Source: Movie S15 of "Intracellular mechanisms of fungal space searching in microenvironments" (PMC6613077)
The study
The authors grow the filamentous fungus Neurospora crassa in transparent PDMS microfluidic networks and use time-lapse laser-scanning confocal microscopy to ask how confining geometry affects growth, branching and the inside of the hypha (Spitzenkörper and microtubules). Large chambers and agar serve as non-constraining controls.

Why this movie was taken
It belongs to the experiments on hyphae in tight, meandering channels about 5 µm wide. The strain is N. crassa GFP (FGSC 9519), whose microtubules are genetically tagged with GFP. Three panels show the same field: left, microtubule fluorescence (green); middle, transmitted light (called phase contrast in the legend), showing the hypha and the PDMS structures; right, overlay. No key is given for the yellow-to-red tints in the green signal; in a related still figure, colours represent relative microtubule density. The field of view is shifted during the recording. Scale bar 5 µm (label partly cut off). The frame interval is not stated and no clock is printed.

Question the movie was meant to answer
How are microtubules arranged inside a hypha as it grows through channels with repeated bends, and how does the hypha grow along this path?

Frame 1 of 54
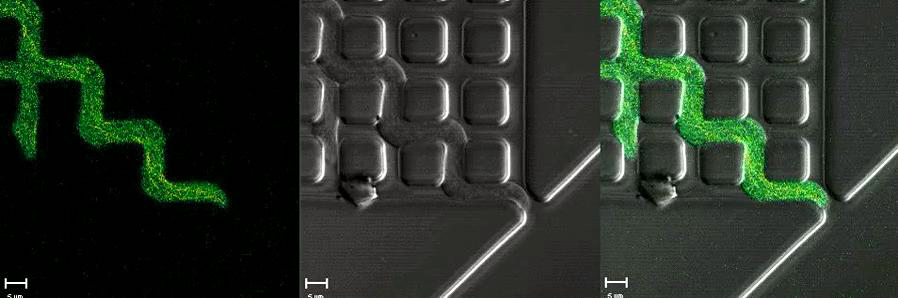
A single Neurospora crassa hypha is threading a lattice of PDMS pillars whose gaps, about 5 µm wide, force it to turn repeatedly. A hypha is a walled, turgor-pressurised tube that extends only at its apex. From work on unconfined hyphae, motors carry secretory vesicles along cytoskeletal tracks to the Spitzenkörper, an apical vesicle cluster that directs where new membrane and wall are added; it is not labelled here. GFP marks the microtubules, the long-range tracks that also help position nuclei and organelles, so the movie can test how this transport system is laid out when the cell must bend.

The hypha has already made a staircase of near right-angle turns, filling the gaps and so taking their shape, while a side branch has entered a neighbouring gap. Microtubule signal runs through the shaft to near the apex, though single filaments are not resolved. If the tints report density, the densest microtubules lie toward the inner corner of successive bends, crossing the tube between them, while the outer curves are sparser; this suggests bundles taking the shortest path. The leading apex, tapered and curving downward, has reached the lattice edge beside the angled wall, probably still growing, which later frames must show.

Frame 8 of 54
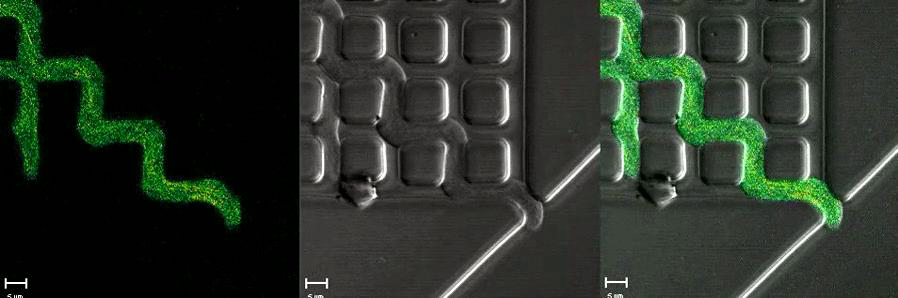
The hypha is extending at two apices at once. The leading tip has advanced roughly 5 µm, through the opening between the two angled walls and tightly around the rounded end of the lower one, while the side branch has lengthened by a similar amount along its gap. The older staircase has kept its position and shape, so the new length comes from wall and membrane added at the tips, confirming that the leading apex was still growing. The tip has also become blunter and fuller than its earlier taper, perhaps as turgor expands newly added wall or as more of it enters the focal plane.

Microtubules have kept pace, with signal reaching close to the advancing apex. The highest density wavers between frames, but a strand repeatedly runs from the last inner corner along the newest segment, and by now it is strongest just behind the fresh bend. This supports the shortcut arrangement and suggests that tracks are extended or bundled behind the tip, probably sustaining vesicle delivery around the turn.

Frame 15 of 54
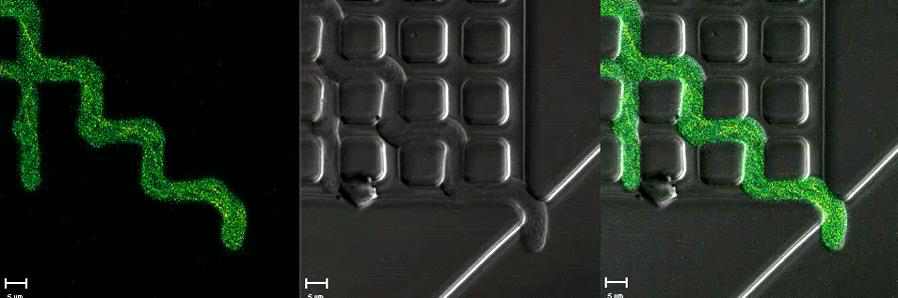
The leading apex has cleared the bend and is extending into the space beyond the angled walls. It added about 6 µm, at or slightly above its earlier pace, so rounding the corner caused no obvious stall. The new segment runs fairly straight away from the wall end rather than hugging the wall, and its apex is broader and rounded. With less lateral confinement, turgor can probably expand the soft new wall more freely before it stiffens, though more of the tip may also have come into focus. The side branch grew only about half as far. Its tip, rounded too, is now squeezing past debris lodged at a pillar foot, close to the lower wall of the lattice, which may be what slows it.

Microtubules first formed one or two dense strands along the last segment. These kept to the inner side on entering the fresh bend but reached its outer flank nearer the apex. As the tip advanced, the outer-flank signal faded, and by now the densest tracks lie on the inner flank beside the wall end. Tracks close to the apex can therefore start on either side, and bundles probably settle onto the shorter inner path afterwards.

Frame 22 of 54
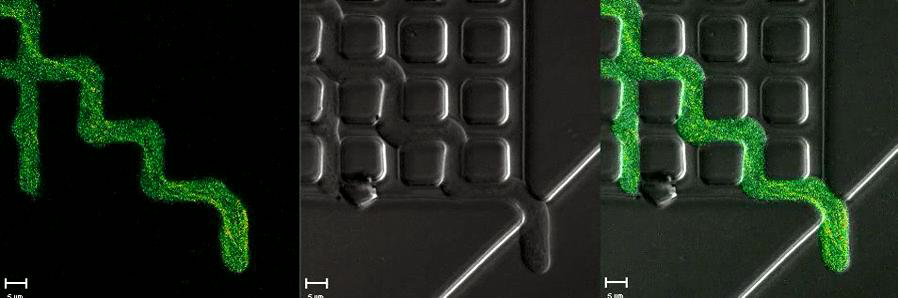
The leading apex is now elongating as a nearly straight tube in the open space, adding roughly another 5 µm at a similar pace while the shaft in the lattice keeps its shape. Freed from lateral confinement, the tube has widened to a little over 6 µm, compared with about 5 µm between the pillars, and the part laid down just past the wall end has itself filled out since it formed. Turgor is therefore probably still stretching young wall behind the dome before it stiffens. The side branch gained less than 2 µm and has almost stopped where it meets the lower wall of the lattice beside the debris. Obstruction is the simplest explanation; loss of vesicle supply to the leader is possible but not needed.

Microtubules in the new segment have become more clearly longitudinal. Scattered density gave way to streaks parallel to the growth axis, then to strands on both flanks, one leading from the inner corner and one along the outer side. They thin out into grainier signal at the extreme apex. This supports tracks assembling or bundling behind the tip, and suggests that inner-corner shortcuts persist at bends while straight tube lets bundles spread across its width.

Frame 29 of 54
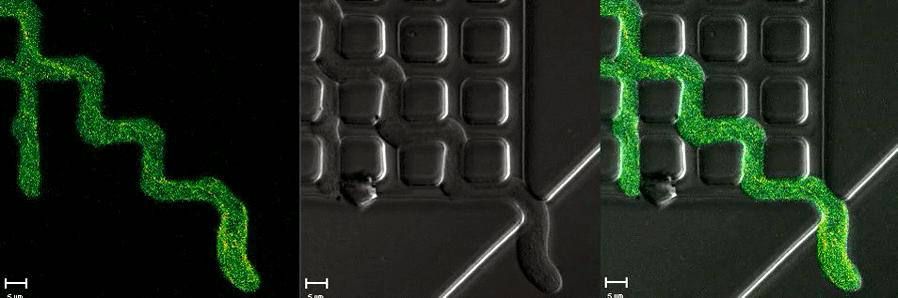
The leading apex is steering itself: with no wall visible at its tip, it has bent about 25° from its straight course and now heads diagonally away from the lower wall. The turn starts as a slight lopsided bulge on one side of the dome, then the whole tip follows. It gains about 5 to 6 µm near the earlier pace, so turning costs no obvious speed. The tube behind keeps its course, though it is still filling out in width, so the curve comes from asymmetric wall addition at the apex, probably because the unlabelled Spitzenkörper shifted off-centre. The new heading is close to the overall diagonal of the staircase. In other work, N. crassa hyphae return to an earlier direction once an obstacle is passed (PMC12109565); that could apply here, though ordinary meandering or a chemical cue is possible.

As the tip begins to turn, the densest microtubule strand runs along the flank that becomes the inside of the new curve, at times to near the apex, while dense signal recurs at the inner corner by the wall end. By the end of the turn this strand has broken into patches on both flanks, so the tracks keep remodelling behind a steadily growing tip. The side branch stays stopped at the lattice wall.

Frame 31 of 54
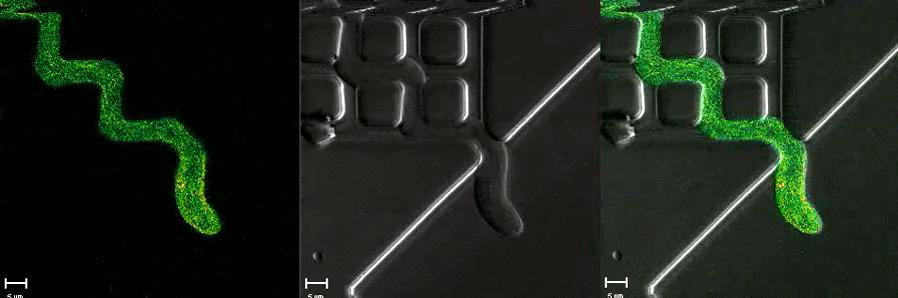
The hypha has kept growing without interruption: the apparent jump comes from the field being moved to keep the leading apex in view. Measured against the fixed wall ends, the apex has advanced by about 1 µm or slightly less. Frame 30 repeats frame 29, so this is one new time point, and the gain fits its earlier pace. It holds its new diagonal heading with a rounded dome, so the turn is a sustained change of growth direction rather than a brief wobble, and the vesicle supply centre has probably settled along the new axis. The stopped side branch is now out of view.

In the newest segment, dense microtubule signal lies on the flank just past the wall end and again on the concave side where the tube turned in open space. If this persists, tracks may take the inner side of a self-made bend too, without any wall pressing there. The newest tube remains far denser in tracks than the older staircase, as expected if they concentrate near the growing end.

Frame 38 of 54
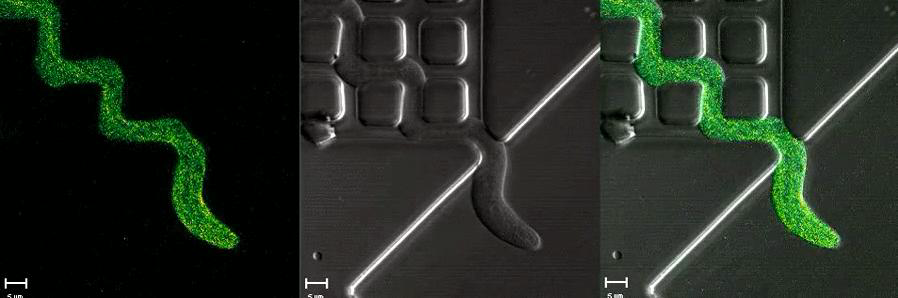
The leading apex is still extending through open space, adding 5 to 6 µm at the same average pace as before. It has swung about 15° further from its original course, so the growth axis had not fully settled as I suggested; its heading has now gone slightly past the staircase's overall diagonal. This is still compatible with directional memory, but a chemical cue or plain meandering remains possible. The bend already made keeps its course, showing that its wall has largely stiffened. The apex has become narrower and more tapered than the tube behind, probably because wall addition is more tightly focused at the tip, though a shift in focus could contribute.

The dense microtubule patch beside the wall end dispersed early, then fainter longitudinal streaks appeared in the straight segment. For much of the interval the denser signal around the free-space bend lay on its convex flank, with only short bright stretches on the concave side, which strengthened again by now. The inner-side preference is therefore intermittent here rather than fixed, and the bundles are probably still remodelling.

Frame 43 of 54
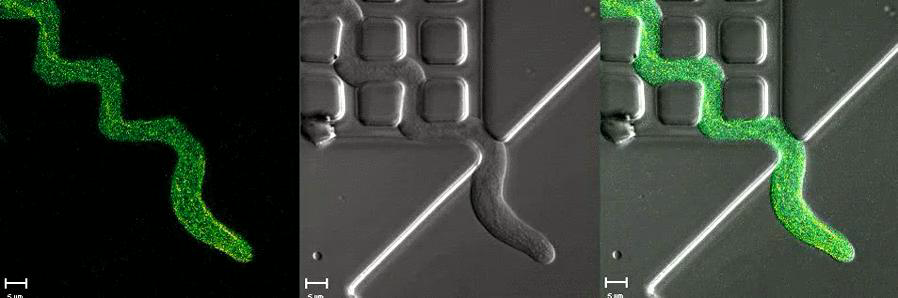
The leading apex has settled on its new axis, extending about 5 µm almost straight at roughly the earlier pace. It no longer turns, so the unlabelled Spitzenkörper is probably centred in the dome. The newest tube, about 5 µm wide, stays narrower than the bend behind it, at about 7.5 µm, with a rounded tip, so the taper I noted earlier was probably a real change in diameter rather than focus. Growth focused on a smaller apical area would produce this.

Microtubules strengthened along the concave side of the free-space bend and stayed dense there for most of the interval, the firmest sign yet that inner-side tracks need no wall contact. A second dense strand appeared on the opposite flank just behind the apex, so for a time tracks lined both sides of the new segment. By now the bend signal has weakened and the clearest strand lies farther forward, along the straight part. Bundles probably form or shift forward with the tip, keeping vesicle tracks near it.

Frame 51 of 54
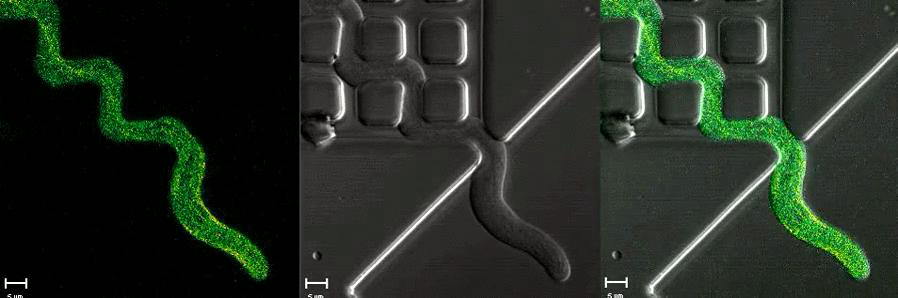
The leading apex has turned again, this time in the opposite sense, so my view that it had settled on its axis was premature. It added about 5 µm near its earlier pace, first almost straight, then curving back toward the lower wall over the last few frames. No obstacle is visible at the tip, so the unlabelled Spitzenkörper probably shifted off-centre again. Small opposing turns around the staircase's overall diagonal fit directional memory with continual correction, but ordinary meandering could look the same.

Microtubule density left the concave flank of the older free-space bend and concentrated along the opposite flank behind the apex, around or slightly before the new turn became visible. That flank is now the inside of the new curve. Dense strands later returned to the older bend, leaving each bend lined on its inner side. This supports short-path bundling in unconfined tube, though whether the tracks help steer the tip or follow it remains unresolved.

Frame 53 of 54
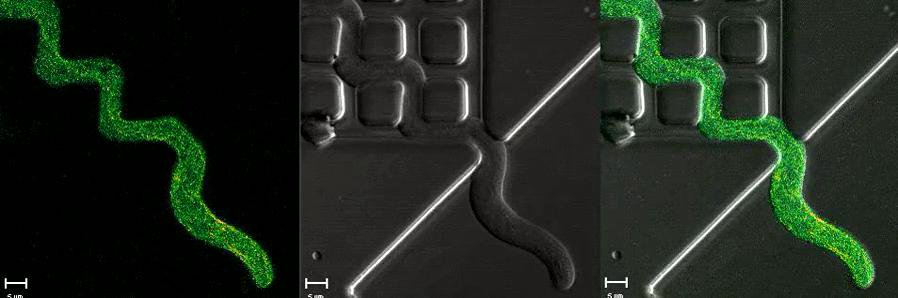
The leading apex is deepening its second turn, gaining about 2 µm at roughly the earlier pace. It has swung a further 15° or so and now heads more steeply toward the lower wall's side than the staircase's overall diagonal, within about 10° of the direction it took just after clearing the wall end. The turn is therefore more than a brief wobble. If directional memory is at work, the tip is overshooting its earlier course, so ordinary meandering remains just as plausible. The dome stays rounded and the tube behind is unchanged, consistent with an unlabelled Spitzenkörper still held off-centre.

Microtubules still line the inner side of the older free-space bend clearly, and the inner side of the newer one where it begins; nearer the apex neither flank is consistently favoured. The rear part of the older bend's strand faded, while density built up at its forward end and spread partly across the tube, toward the strand inside the new curve. Tracks may be linking the two inner sides by a diagonal shortcut, as between staircase corners, but a single frame of grainy signal cannot establish a continuous bundle.

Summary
A Neurospora hypha extends by adding membrane and wall at its apex. Turgor drives this expansion, and from other work, vesicles arrive along cytoskeletal tracks and are organised by the Spitzenkörper, unlabelled here (PMC5133687). At frame 1 the hypha had already made a staircase through the pillar lattice, and its apex had reached the exit. It rounded the wall end by frame 15 and then grew into open space. It turned onto a diagonal by about frame 29 and slightly past it by frame 38, ran almost straight to about frame 43, and curved back by frames 51 to 53. The apex advanced roughly 40 µm at a nearly steady pace, about 1.1 µm per new image; roughly three frames in ten repeat the one before, and absolute speed is unknown because no interval is given. Lattice tube kept its shape, while tube in the open space widened after it formed. The side branch slowed from about frame 12 and stopped by frame 22 where it met the lattice's lower wall beside debris, so obstruction is likelier than competition for vesicles. GFP-tagged microtubules followed the apex, while their densest regions broke up and re-formed behind it.

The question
The movie answers the question partly. It shows clearly that the hypha follows a bent path by tip growth: the apex rounds the wall end without an obvious stall (frames 1 to 15), and each bend then keeps its course. The microtubule arrangement is less certain. If the tints report density, microtubules run along the tube and tend to cut from one inner corner to the next (frames 1 and 8). At the wall-end bend they reached the outer flank near the apex in frames 9 to 13, then favoured the inner flank from frame 15, so this is a tendency that tracks settle into rather than a strict rule. Individual filaments are not resolved. Most lattice bends predate this recording; the authors' Movie S14 shows the same hypha making them, with the same strands from inner corner to inner corner.

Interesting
First, dense microtubules often line the inner side of a bend made in open space (frames 25 to 28 and 39 to 53), so wall contact is probably unnecessary and bundles may simply take the shortest path. Confidence is moderate: in frames 33 to 36 the convex flank was denser, and the signal is grainy. Measuring flank density in three dimensions across many free bends would test this.

Second, the apex turns one way and then the other without a visible obstacle, swinging by about 50° and then back by about 40° around the staircase's overall diagonal (frames 15 to 38 and 38 to 53). At both turns density lies on the future inner flank about as the turn begins. Microtubules might bias the Spitzenkörper, or merely follow it. The turns are certain but their cause is not; directional memory with overshoot and ordinary meandering look alike here. Dual labelling at known intervals, with local microtubule disruption, could separate these.

Third, the tube goes on widening behind the apex once it is free: from about 6 µm soon after formation to about 7.5 µm at the same place later, against a steady 5 µm between the pillars, while the newest tube is again only about 5.5 µm wide. Young wall may still yield to turgor some distance behind the dome. Confidence is moderate, because brightness and focus affect apparent width. Marking the wall with beads or a pulse of wall stain would show whether it stretches.

